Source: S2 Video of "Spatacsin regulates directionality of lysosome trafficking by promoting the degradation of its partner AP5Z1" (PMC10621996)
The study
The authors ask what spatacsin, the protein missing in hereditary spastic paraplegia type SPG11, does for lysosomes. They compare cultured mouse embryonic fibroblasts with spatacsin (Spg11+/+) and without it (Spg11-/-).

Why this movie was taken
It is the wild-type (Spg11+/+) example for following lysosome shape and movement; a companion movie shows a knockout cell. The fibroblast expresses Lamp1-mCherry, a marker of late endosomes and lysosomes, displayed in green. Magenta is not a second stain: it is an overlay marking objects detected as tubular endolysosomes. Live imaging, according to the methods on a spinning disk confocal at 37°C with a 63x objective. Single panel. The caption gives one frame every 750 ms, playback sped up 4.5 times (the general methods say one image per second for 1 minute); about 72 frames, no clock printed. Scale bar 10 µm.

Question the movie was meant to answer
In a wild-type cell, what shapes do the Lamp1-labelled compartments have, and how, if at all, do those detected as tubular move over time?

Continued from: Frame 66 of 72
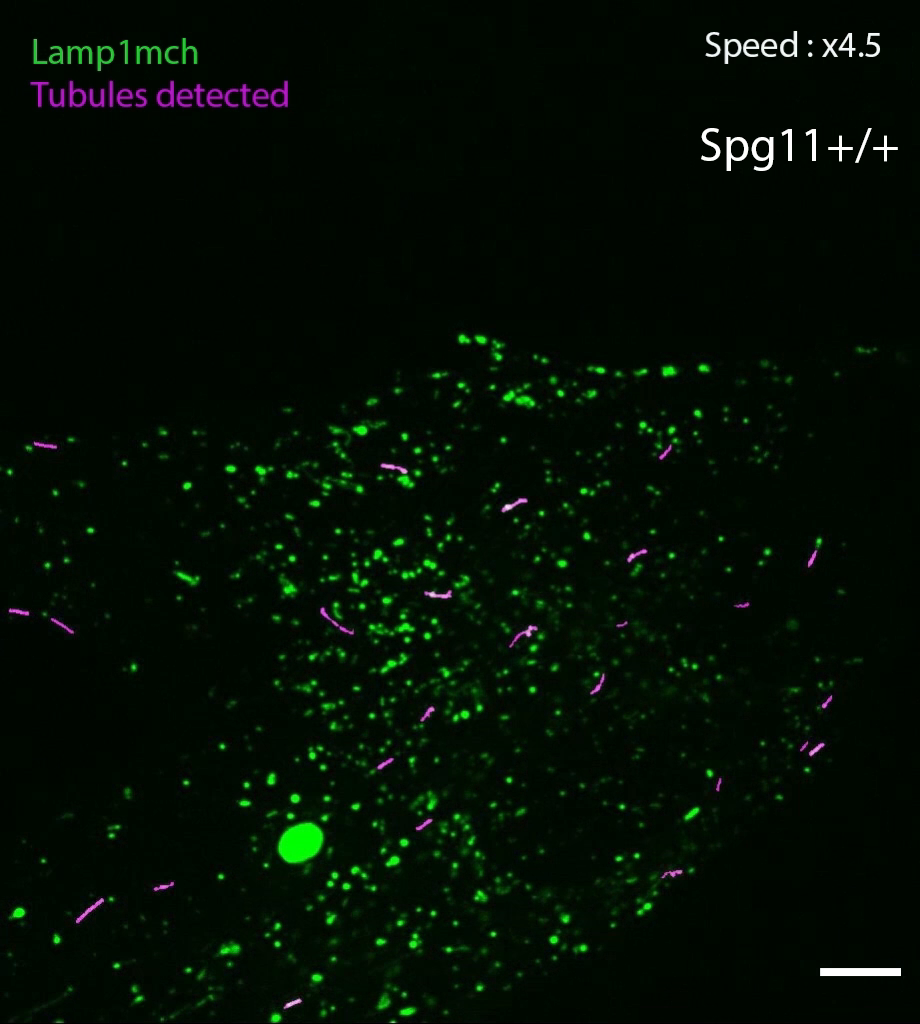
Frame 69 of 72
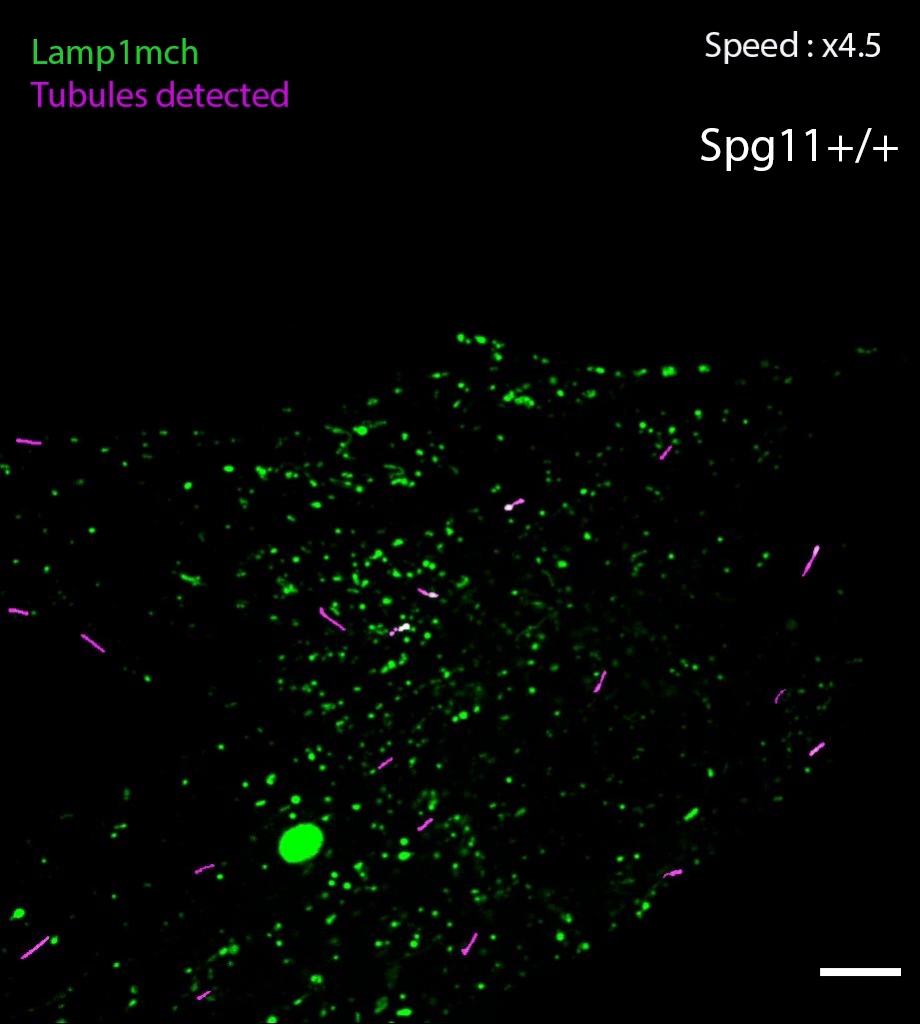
The far-left tubule now comes free of the body it was drawn from, the clearest separation so far. It moves about 4.4 µm further inward at roughly 1.5–3 µm/s, keeping its length near 3.4 µm, and a gap of more than 2 µm opens within one interval. As it leaves, the bright body springs back by about 1.4 µm over 2–3 s to near its old place beside the parked outer tubule. Body and tubule were therefore probably joined under tension until the link broke. Fission fits best; the release of a tight contact between two organelles is still possible.

Tubules in the left-hand cytoplasm otherwise travel in both directions and pause independently. In the lower left, the outward carrier covers about 7 µm in 1.5 s, sliding past a round body that briefly hides its rear, and then slows; its length of about 4 µm is probably unchanged. The inward one slows from over 3 to under 2 µm/s. The reversed rod near the upper left margin makes one more fast step outward, then nearly stops.

Above the huge Lamp1 body, the stretched tubule keeps its place while its rear part is marked only intermittently.

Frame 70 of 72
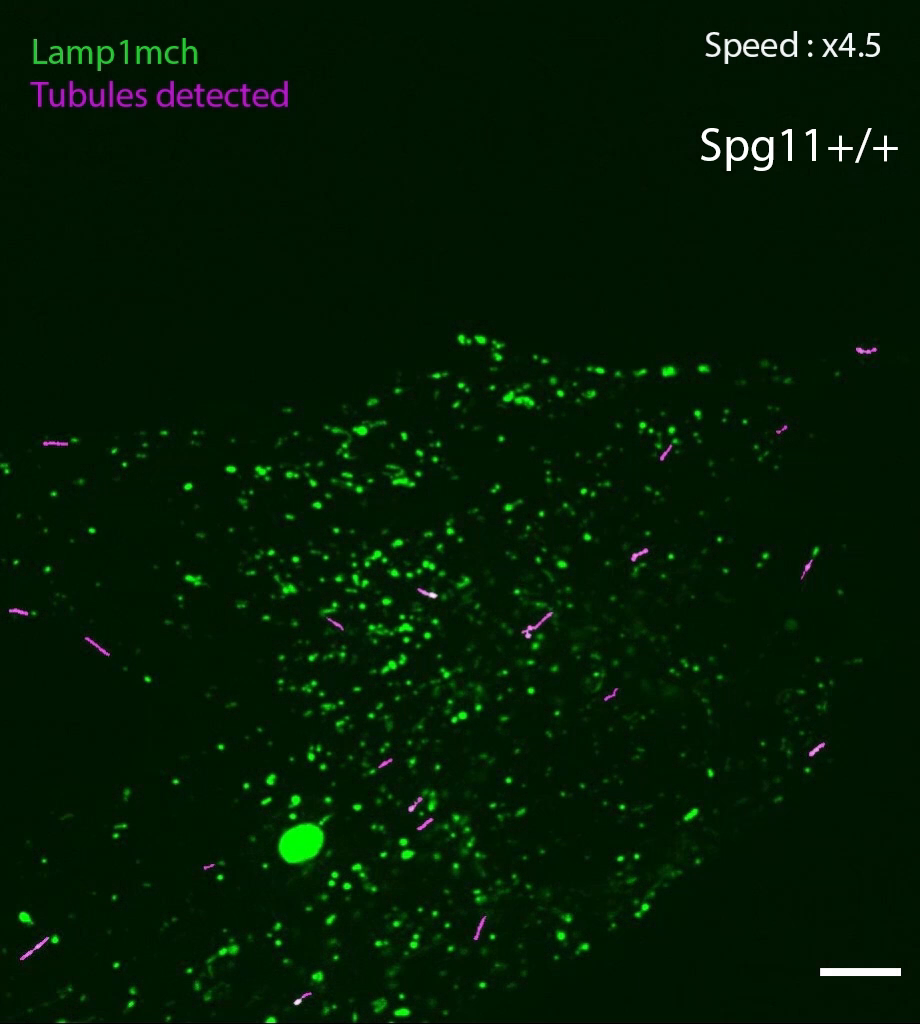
Repeated reversal is now the clearest behaviour. The rod near the upper left margin leaves its near-stop and runs back inward by about 3.3 µm in one interval (over 4 µm/s), keeping its length near 3 µm. It has now gone in, out and in again along nearly the same line, as expected if opposing motors on one organelle win by turns.

Near the lower margin, a 3 µm tubule slides about 2.3 µm along its axis toward the cell centre without stretching. The inner far-left tubule slows to under 1 µm/s, while the body it left rests. The lower-left outward carrier stalls at about 4 µm, just past the round body.

A thin process about 2 µm long now reaches the huge Lamp1 body. A small bright endolysosome had already come to lie about a micrometre from that spot, so the process is probably this neighbour stretching to touch the body rather than membrane drawn from it. On the right, a bright end loses its mark while its tail keeps one; fission is unresolved. The branched central mark was already faintly visible.

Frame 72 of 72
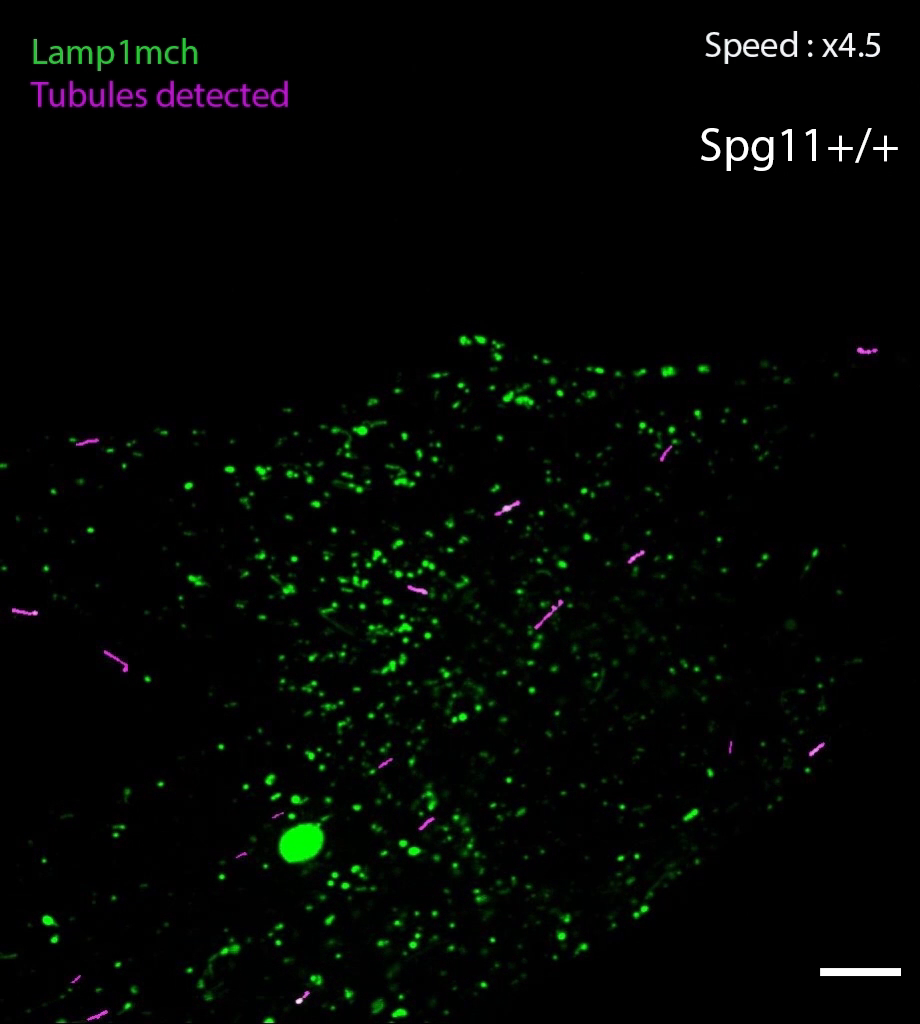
The fibroblast ends the recording as it began, with tubules running, pausing and turning while most round lysosomes stay put. The inner far-left tubule, nearly halted before, picks up again to about 2 µm/s and gains roughly 2.5 µm inward. Its front then hooks onto a faint compartment that had been waiting in its path. The rod near the upper left margin, unmarked for one frame, probably runs almost 4 µm further inward.

In the lower left, the stalled outward carrier advances again at about 4 µm length and is leaving the field, so its hold was temporary. A bright compact endolysosome nearby moves about 2.5 µm inward at a steady 1.7 µm/s, showing that round compartments can travel too.

The branched central compartment resolves into two: a 4 µm tubule keeps sliding along its own axis past a small body that stays in place, so the branch was an overlap and not fission. The small endolysosome against the huge Lamp1 body stays there, without visible fusion. Across the movie, reversible motility is clear; the far-left parting with recoil is the best case for fission, and fusion remains unproven.

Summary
This wild-type fibroblast digests cargo in hundreds of separate Lamp1-positive endolysosomes. Most are round, and about four fifths move less than 0.4 µm between frames over the 53 s, while elongated ones repeatedly park, run, stretch and turn. Their straight courses and speeds of roughly 0.5–4 µm/s (a quarter lower if the interval was 1 s) fit transport by microtubule motors, although neither microtubules nor motors are labelled.

By 2 s, one tubule had parted from a bright compartment on the left and was running outward. At about 5 s, a central tubule left a round lysosome with a bulb at its rear and was hauled away, bulb last. Between 15 and 22 s, the 5 µm tubule right of the central bundle reversed and slid past a stationary lysosome. Tubules then moved both ways near the huge Lamp1 body (22–27 s), which stayed in place. The longest runs, about 14–17 µm, came at 38–44 s. From about 42 to 53 s, a rod near the upper left margin went inward, outward and inward again. At 46–51 s, a far-left tubule drew out of a bright body, shifted it, came free, and the body sprang back. About 18–29 compartments were marked as tubular in the frames described (mean 23), although individual marks came and went.

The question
Lamp1 compartments are mainly round, about a micrometre or less across, with a minority detected as straight, curved, hooked or apparently branched tubules, mostly 1–4 µm long and occasionally 6–7 µm (frames 1, 21, 45, 57, 72). Many of these tubules move: they slide along their axes, pause, turn, reverse and change length (frames 9–31, 45–60, 63–70), whereas others stay parked.

The movie answers the shape and motility question clearly for this one cell, but only partly for tubule dynamics. Detection misses and merges objects, so marks cannot give reliable counts or lifetimes, and several apparent branches were overlaps. Tubules part from brighter bodies several times (frames 1–4, 6–9, 62–69); the last, with recoil, is probably fission. Fusion is unproven: two bodies that merged into one outline on the left separated again. The companion knockout cell carries about two marks per frame, consistent with fewer tubules without spatacsin (PMC6797781), but one cell of each cannot establish it.

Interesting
1. One rod reversed twice along nearly the same line at almost constant length (about frames 57–72). Opposing motors may win by turns on one organelle. The reversals are fairly certain; the mechanism is a guess. Label microtubule plus ends and acutely inhibit dynein or kinesin-1.

2. Tubules appear to be under tension. A far-left body was pulled about 1 µm by its emerging tubule and returned over about 3 s once the tubule came free (frames 62–69), and a bright endolysosome was rod-like while running and compact at rest (frames 36–45). The displacement and return are fairly certain; a cut in membrane, as against a released contact, is only probable. Image faster with a luminal dye as well as Lamp1, and test whether inhibiting dynamin or depolymerising microtubules abolishes recoil.

3. Neighbouring tubules behave independently: one stays parked for seconds while another leaves (frames 9–30). Tethers, perhaps at ER contacts, or motor regulation on each organelle could explain this. The difference is clear, the cause speculative. Co-image ER and microtubules, then disrupt contact proteins and measure pause times.

